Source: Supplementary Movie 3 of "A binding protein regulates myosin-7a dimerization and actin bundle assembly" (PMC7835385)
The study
The authors purify full-length Drosophila myosin-7a, an actin-based motor, and M7BP, which binds its tail. They test in purified systems and in cultured cells what the two proteins do together on actin.

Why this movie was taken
It is a cell-free assay with two separately labelled sets of actin filaments (actin from rabbit skeletal muscle). Myosin-7a and M7BP were added without nucleotide to filaments fixed to the coverslip, then free filaments were infused, and the sample was imaged by TIRF microscopy after ATP was added. Green is GFP on myosin-7a; red is surface-immobilized actin (rhodamine-phalloidin); cyan is free actin (Alexa Fluor 647-phalloidin). Overlapping colours mix, for example green and red give yellow. There are three panels, one large at left and two smaller at right; the text does not say how they differ, and they appear to be separate regions of the same kind of assay. About one frame every 4 s for 15 min; the printed clock runs from 0 to 899 s. Scale bar 5 µm, drawn in the lower right panel.

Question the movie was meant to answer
In the presence of myosin-7a, M7BP and ATP, what do the free actin filaments do over time relative to the immobilized filaments and to the myosin signal?

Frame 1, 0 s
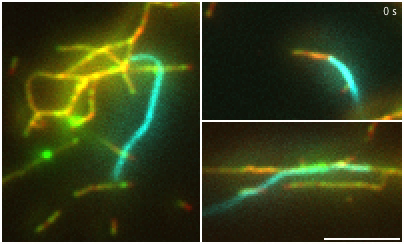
This is a minimal actin-sorting system: a motor, its tail-binding partner and two populations of filaments, with no cell. Myosins of this family fold tail onto head when idle and need opening and pairing to work (PMC8352590); M7BP pairs Drosophila myosin-7a into a walking dimer (PMC12125552), and is thought to add an actin-binding tether. One complex could therefore grip two filaments, and with ATP its heads could step toward a barbed end while the tether holds on. The assay tests whether that turns crosslinking into sliding and alignment of free filaments along fixed ones.

At the start, myosin-7a already coats much of the immobilized actin, with dense foci that are probably motor clusters or aggregates. Such loading fits strong binding before ATP. The free actin is docked but only partly aligned. At left it arcs away from a decorated junction and crosses other fixed filaments at isolated points, probable attachment sites. At upper right it already lies along the curved outer half of a single hooked fixed filament, with its inner tip on the straight stretch and its outer end running past the hook. At lower right one stretch lies along a myosin-rich track, while the rest angles away and fades, perhaps rising out of the TIRF field. Its thickness may mean small bundles. A single frame cannot show sliding or filament polarity.

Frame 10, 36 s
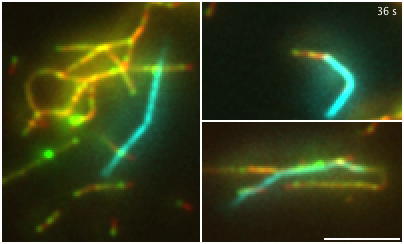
The motor–M7BP complexes have probably begun to carry free actin already, while its looser contacts are still being tested. At lower right the docked filament's inner tip draws back along the myosin-rich track by about 0.3 µm, and at upper right the inner tip creeps about 0.2 µm along the straight part of its fixed filament, both near 8–10 nm/s. Shifts this small could still be thermal, so their direction has to persist before they count as sliding.

At left, the filament stays curled toward the myosin-rich junction through 24 s, then lets go by 28 s and springs nearly straight. It remains held where it crosses two fixed filaments. This abrupt recoil suggests that the junction was a strained tether; ATP-driven head release, or simple rupture under load, could have freed it.

At upper right, the outer arm swings out and then back into a sharp bend. The bend sits where the fixed filament itself hooks, so tethers along that hook probably hold it there while thermal motion or flow moves the loose end. At lower right, the loose outer tail also fluctuates. Part of the neighbouring rhodamine actin disappears from view between 8 and 12 s, so that set is not fully immobilized.

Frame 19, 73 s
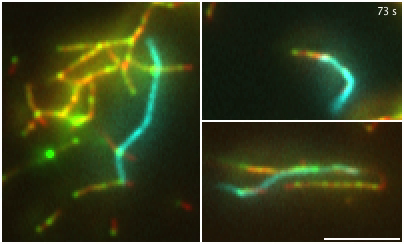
The motor–M7BP complexes capture loose ends of free actin and, at the same time, slowly transport docked filaments. The inner tips at upper and lower right advance another 0.2–0.3 µm in the same direction as before, at about 8–10 nm/s, which favours stepping over wandering. Meanwhile GFP puncta on the fixed filaments creep one way along each filament at a few nm/s. At upper right they go the way the free actin goes, as expected if heads walk on the fixed track and carry cargo. Other work puts this motor near 8 nm/s when M7BP pairs it (PMC12125552).

At left, the free filament's lower tail swings past its crossing and, by 53 s, docks at the end of another fixed filament. It stays there, sharply kinked at the crossing, which implies tethers stiff enough to hold bent actin. The opposite end still fluctuates.

Between 65 and 73 s, the myosin-coated loop in the immobilized network opens and nearby links rearrange. Motor tension could have broken or detached these filaments, though photodamage is possible.

At lower right, a myosin-rich crossing and its short rhodamine filament vanish by 73 s; the kink there relaxes, consistent with a released tether. The far tail now curls around a GFP-marked contact.

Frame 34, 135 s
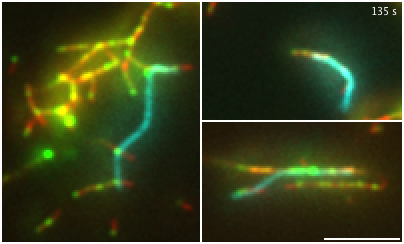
The motor–M7BP complexes now show sustained sliding on two tracks, and zipper a third point contact into a parallel pair. At upper right the inner tip gains another 0.4 µm, about 1 µm since the start at 7–8 nm/s, while the arm beyond the bend shortens. The filament keeps its length of about 5 µm, so this is translation, not further zippering or growth. At lower right the kinked stretch straightens onto its myosin-decorated track by 82 s, and its inner tip also withdraws 0.4 µm, about 1 µm in all, as GFP strengthens along the overlap.

At left, the free filament's upper end leans to one side of its myosin-rich crossing until 114 s, swings across by 123 s, and lies flat along the fixed filament by 135 s. So fast a switch suggests thermal search followed by capture at successive tethers; the realigned arm keeps roughly its former length. The lower tail advances a few tenths of a micrometre, a hint of slow transport.

On the neighbouring fixed filament at lower right, a train of GFP puncta moves toward the opposite end from its neighbours, so each track sets its own direction.

In the fixed network, the opened loop's lower strand disappears by 94 s and its myosin condenses into a round focus, probably as contractile clustering pulls loose actin inward.

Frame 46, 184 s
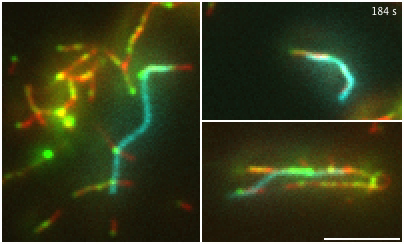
The motor–M7BP complexes now slide free actin at all three sites. At left, the free filament's upper tip withdraws along the fixed filament by roughly 0.55 µm, about 11 nm/s, exposing more rhodamine actin, while its lower tail advances past the last crossing by about 0.3 µm. The inner end of that horizontal fixed filament parts from the junction between 147 and 160 s and curls toward the myosin-rich corner. The corner then creeps away from the withdrawing tip, and the span below bows. Motors on the aligned arm are probably pushing actin faster than the crossings let it pass; the fixed filament's release may also have contributed.

At upper right, overlap grows as the inner tip gains about 0.3 µm and the distal arm shortens. At lower right, the free filament's inner tip withdraws about 0.4 µm along the track, and a myosin-rich crosslink forms between neighbouring rhodamine filaments by 168 s. The main track's own outer extension, loose and tilting since about 60 s, has gone from view by 184 s.

The fixed network yields abruptly between 176 and 184 s: upper links vanish and one strand swings onto a neighbouring junction. Motor tension probably caused this, though photodamage remains possible.

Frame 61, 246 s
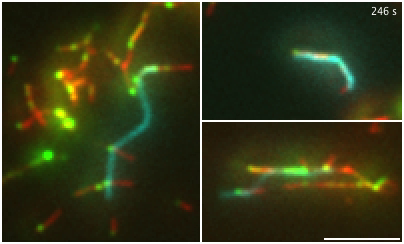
The motor–M7BP complexes now haul free actin faster, near 11–12 nm/s at upper and lower right, up from about 8 nm/s. At upper right, the inner tip advances about 0.6 µm and nearly reaches the far end of the fixed filament, while the distal tip withdraws by a similar or slightly larger distance and uncovers the hook of the track beneath it. The contour length stays near 5 µm, so both ends move together; steadiness in one direction favours heads stepping over diffusion. Lost side contacts, and so less drag, could explain the rise in speed.

At left, the upper tip retreats about 0.85 µm, roughly 14 nm/s, and the myosin-rich corner moves toward the neighbouring GFP-tipped filament. Both lower crossings shift about 0.3–0.4 µm along their fixed filaments, and a GFP spot moves with the lowest one, so motors there probably walk while holding the free filament crosswise. At lower right, the inner tip withdraws about 0.6 µm as the outer tail creeps out, and the bright myosin patch drifts the same way.

Rhodamine actin keeps remodelling: a network link parts between 205 and 213 s, and the crosslink at lower right collapses into a V, probably under motor tension.

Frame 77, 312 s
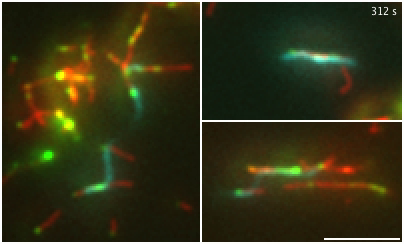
The motor–M7BP complexes keep moving free actin, and load is now stored as bending and released as contacts fail. At upper right, the inner tip advances about 0.7 µm and slides past the end of its fixed filament by about half a micrometre as the bent arm shortens. Between 307 and 312 s that arm springs free and straightens, conserving total length. Its release uncovers the hooked end of the fixed filament, so tethers along that curve had held the arm bent.

At left, the middle span vanishes by 258 s, flickers back at 262 s and again between about 283 and 291 s, then fades and returns. It was therefore probably buckling out of the TIRF field rather than severed, as expected if motors feed actin against the lower crossings. Its corner meets the GFP-tipped neighbour, then shifts toward the junction by 312 s. The lower tail swings after 291 s and zippers onto a fixed filament, where GFP strengthens.

At lower right, the free filament's inner tip withdraws another 0.7 µm at about 13 nm/s, leaving bare rhodamine actin behind it. The V loses one arm by 279 s and straightens, consistent with lost tension.

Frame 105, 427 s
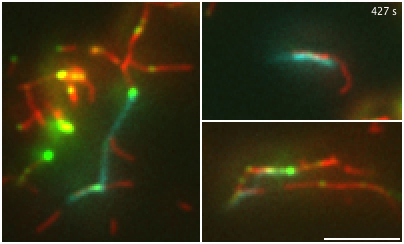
The motor–M7BP complexes have now transported the left free filament off its upper track while keeping hold of its end. The upper tip runs back to the junction, and by 369 s its myosin-rich corner has merged with the lower GFP focus. The horizontal fixed filament bends toward this focus, then straightens away from it by 427 s, probably because a loaded tether released. The opposite tip advances about 1.2 µm and passes the end of its fixed filament. The dim middle span reappears taut and continuous by 427 s, confirming that it had not been severed, and the fixed filament at the crossing curves toward it.

At upper right, sliding continues at about 11 nm/s, and the trailing tip withdraws from the curve toward the straight stretch of its track, while the leading end overhangs and dims, probably leaving the TIRF field.

At lower right, the inner tip slides a further 1.3 µm or so, still near 11 nm/s. From about 353 s a rhodamine strand swings down from the inner end of the main track and by 390 s links it, with GFP along it, to the free tail. It hinges where the track's lost extension had been, so it is probably that loose end, recaptured. GFP puncta then move outward along it.

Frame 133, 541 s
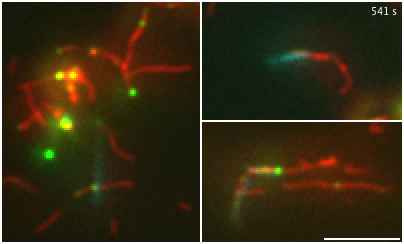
The motor–M7BP complexes continue to slide free actin, but under load filaments part and contacts are lost one after another. At lower right the span bridging the main track and the lower contact vanishes between 459 and 463 s, leaving two separate pieces of free actin. The lower piece at once swings about its contact with a newly loose end, so the filament probably snapped between motors on the two tracks. The piece on the main track keeps sliding: its trailing tip and bright myosin focus move together by about 0.8 µm. Motors may be gathering at a barbed end there, though polarity is unmarked. The lower piece leaves the short rhodamine filament and lies along the linking strand by about 530 s.

At left, the upper end leaves the myosin focus between 447 and 451 s, bends toward the loose tip of the curved fixed filament, and is free of it by 484 s. The lower arm peels off its fixed track between 500 and 509 s, leaving the filament crossing at a single GFP-marked point. GFP thins along that track too, so motor loss or load probably broke the parallel attachment.

At upper right, the trailing tip advances about 1.6 µm (roughly 14 nm/s), while the overhang pivots at the track's end as a flexible, untethered arm.

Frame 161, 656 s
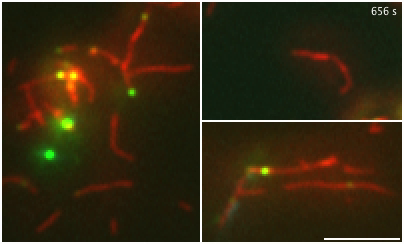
The motor–M7BP complexes have carried free actin to the ends of its tracks, where it dwells briefly and detaches. At upper right, the trailing tip slides nearly to the track's end by 562 s. The filament then pivots there on a tiny contact at 578 s and is gone by 599 s, when a faint GFP dot remains, probably the last motors at the tip. At left, the filament leaves its last crossing and is captured along the curved fixed filament by 554 s. It then shifts toward that track's loose tip and is gone by 636 s, though sliding and swinging are hard to separate here.

At lower right, the myosin focus travels another 0.8 µm with its piece of free actin, which shortens on the track as it overhangs the corner and has largely faded by 653 s. The other piece moves outward along the linking strand by roughly 2 µm, with swinging included; GFP puncta on that strand walk the same way at about 7–9 nm/s. On the neighbouring fixed filament, the last GFP focus of a train that has walked one way since the start advances about 0.8 µm without visible free actin. At about 7 nm/s, close to the speed reported for M7BP-paired motors (PMC12125552), it shows the motors' own walking.

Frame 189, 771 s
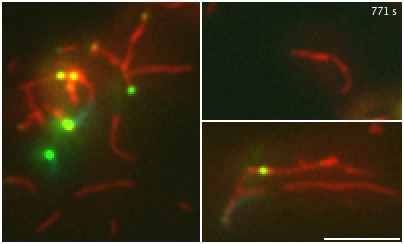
The motor–M7BP complexes at left now hold one free filament at two myosin foci and draw it through them, with no aligned track carrying it. The filament appears by about 669–677 s with an upper arm of roughly 3.6 µm beside the large focus, partly along a stubby fixed filament. A faint strand continues to the lower focus, with a short tail beyond it of about 0.9 µm. The arm swings off by 734 s, returns by 751 s and points toward the hooked filament by 771 s, when it measures about 2.4 µm, while the tail has grown to about 1.7 µm. Loss on one side and gain on the other favour transport, probably of a newly captured, or recaptured, filament.

At lower right, free actin fluctuates around the GFP-marked tip of the linking strand, then arcs onto the short rhodamine filament by 771 s. The bright myosin focus has almost stalled, with little free actin visible beside it; spent ATP is an unlikely cause, because the GFP focus on the neighbouring filament keeps moving about 1.4 µm by 734 s (nearly 20 nm/s, faster than before). That focus vanishes by 751 s, short of the filament's end, through detachment or bleaching. At upper right, the emptied track is unchanged.

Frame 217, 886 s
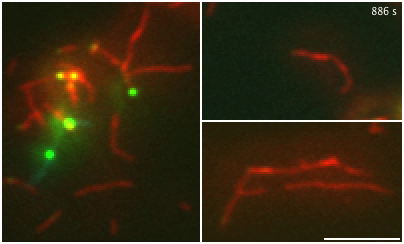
The motor–M7BP complexes at left keep threading free actin through their two foci, while in the lower right region the last contacts let go. There the arc swings off the short rhodamine filament, shrinks to a faint stub at the linking strand's tip by 808 s and is gone by 829 s. The nearly stalled myosin focus resumes after about 805 s, advancing about 0.7 µm toward the corner at roughly 17 nm/s, and vanishes by 849 s, just short of it. Because it was still bright one frame earlier and foci at left stay bright, it probably detached as a unit rather than bleached. The fixed filament beneath it remains. Release from a drag may explain the restart.

At left, the captured filament swings around the large myosin focus while its visible arm shortens steadily, from about 2.4 to 1.6 µm. The strand to the lower focus is clear and continuous by 829 s, and the tail beyond that focus grows from about 1.7 to 2.3 µm. The matched change, about 6 nm/s on each side, favours motors drawing actin through the clusters; tilting out of the TIRF field or bleaching could shorten the arm but would not lengthen the tail. Upper right remains an empty track.

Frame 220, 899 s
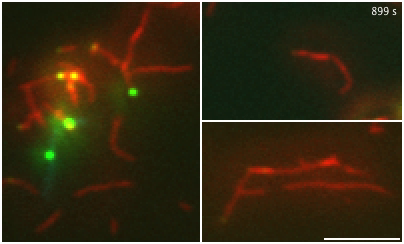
The motor–M7BP clusters at left end the movie still holding free actin, probably feeding one filament through two of them. The arm beside the large myosin focus is about 1.4 µm, slightly shorter than at 886 s, while the strand between the foci is clear and the tail beyond the lower focus swings widely and reaches about 2.7 µm. This pairing supports threading over bleaching, although the tail's dimming and return shows that tilt affects visible length. The lower focus acts as a hinge, gripping the filament while its far end moves thermally.

At lower right, a rhodamine filament's tip swings away and back within seconds, so it is only partly anchored. The other regions hold no visible free actin.

Overall, free filaments were captured, aligned along fixed actin, slid from the first minute at about 8 nm/s and later at 11–14 nm/s, and often released near track ends. Where motors and cargo could both be followed on one track, they went the same way. This fits heads stepping along the fixed filament with a second grip on the free one, though this movie lacks controls that would assign that grip to M7BP.

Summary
Myosin-7a heads grip and step along actin, while a second grip, thought to involve M7BP binding the tail, could hold another filament. Motors coat much of the fixed actin at 0 s, and free filaments touch it at scattered points or lie partly along it. Sliding begins almost at once: at upper and lower right, free actin moves steadily at about 8 nm/s, covering about 1 µm by 135 s, then at 11–14 nm/s. At left, contacts break and re-form until the filament zippers onto a track by 135 s and slides from then on. Meanwhile GFP puncta walk one way along each fixed filament, mostly at 3–9 nm/s, in the direction the free actin moves on shared tracks. Bent filaments store load: one arm springs straight by 312 s, a span at left probably buckles out of the TIRF field, and the lower right filament parts in two at about 460 s. Free actin leaves the upper right track by 599 s and the left tracks by 636 s. A filament threaded through two myosin foci appears at left by 677 s, and the last lower right free actin goes by 829 s.

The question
Free filaments are captured by myosin-decorated fixed actin, align with it, slide along it in a sustained direction, and often detach near track ends. Myosin marks crossings and overlaps, and some foci travel with a sliding tip. The movie answers this clearly for what the filaments do. Compare 0, 135 and 312 s at upper and lower right for sliding, 114 and 135 s at left for alignment, and 656 s for the emptied upper right track. It answers only partly for mechanism. Shared direction of motors and cargo supports heads walking on the fixed filament, and a companion movie of the study shows the motor without M7BP binding actin only transiently. With no such control here and no polarity mark, this movie cannot assign the second grip or identify barbed ends. Fading and tilt also limit length measurements.

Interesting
Myosin goes from a near-continuous coat at 0 s to a few foci by 656 s, several at filament tips. On several filaments puncta can be followed walking off toward one end, so directed walking and run-off explain part of the thinning; detachment and bleaching probably add to it. I am confident of the walking, less so that the tips are barbed ends; barbed-end labels would test that.

The fixed network at left breaks and partly condenses around myosin foci between 65 and 312 s. This suggests that motor–M7BP complexes generate contractile tension, perhaps relevant to actin bundles in cells. I am fairly confident of the remodelling, less so of its cause. Dose-matched imaging without ATP, or with an oxygen scavenger, would separate tension from photodamage.

From 677 s, two myosin foci at left hold one filament, whose arm shortens from about 3.6 to 1.4 µm as its tail lengthens from about 0.9 to 2.7 µm by 899 s. The nearly matched change, at 8–10 nm/s on average, suggests that clusters thread actin with no fixed track beside it. My confidence is moderate, because tilt changes visible length; speckled free actin with three-dimensional tracking would decide.

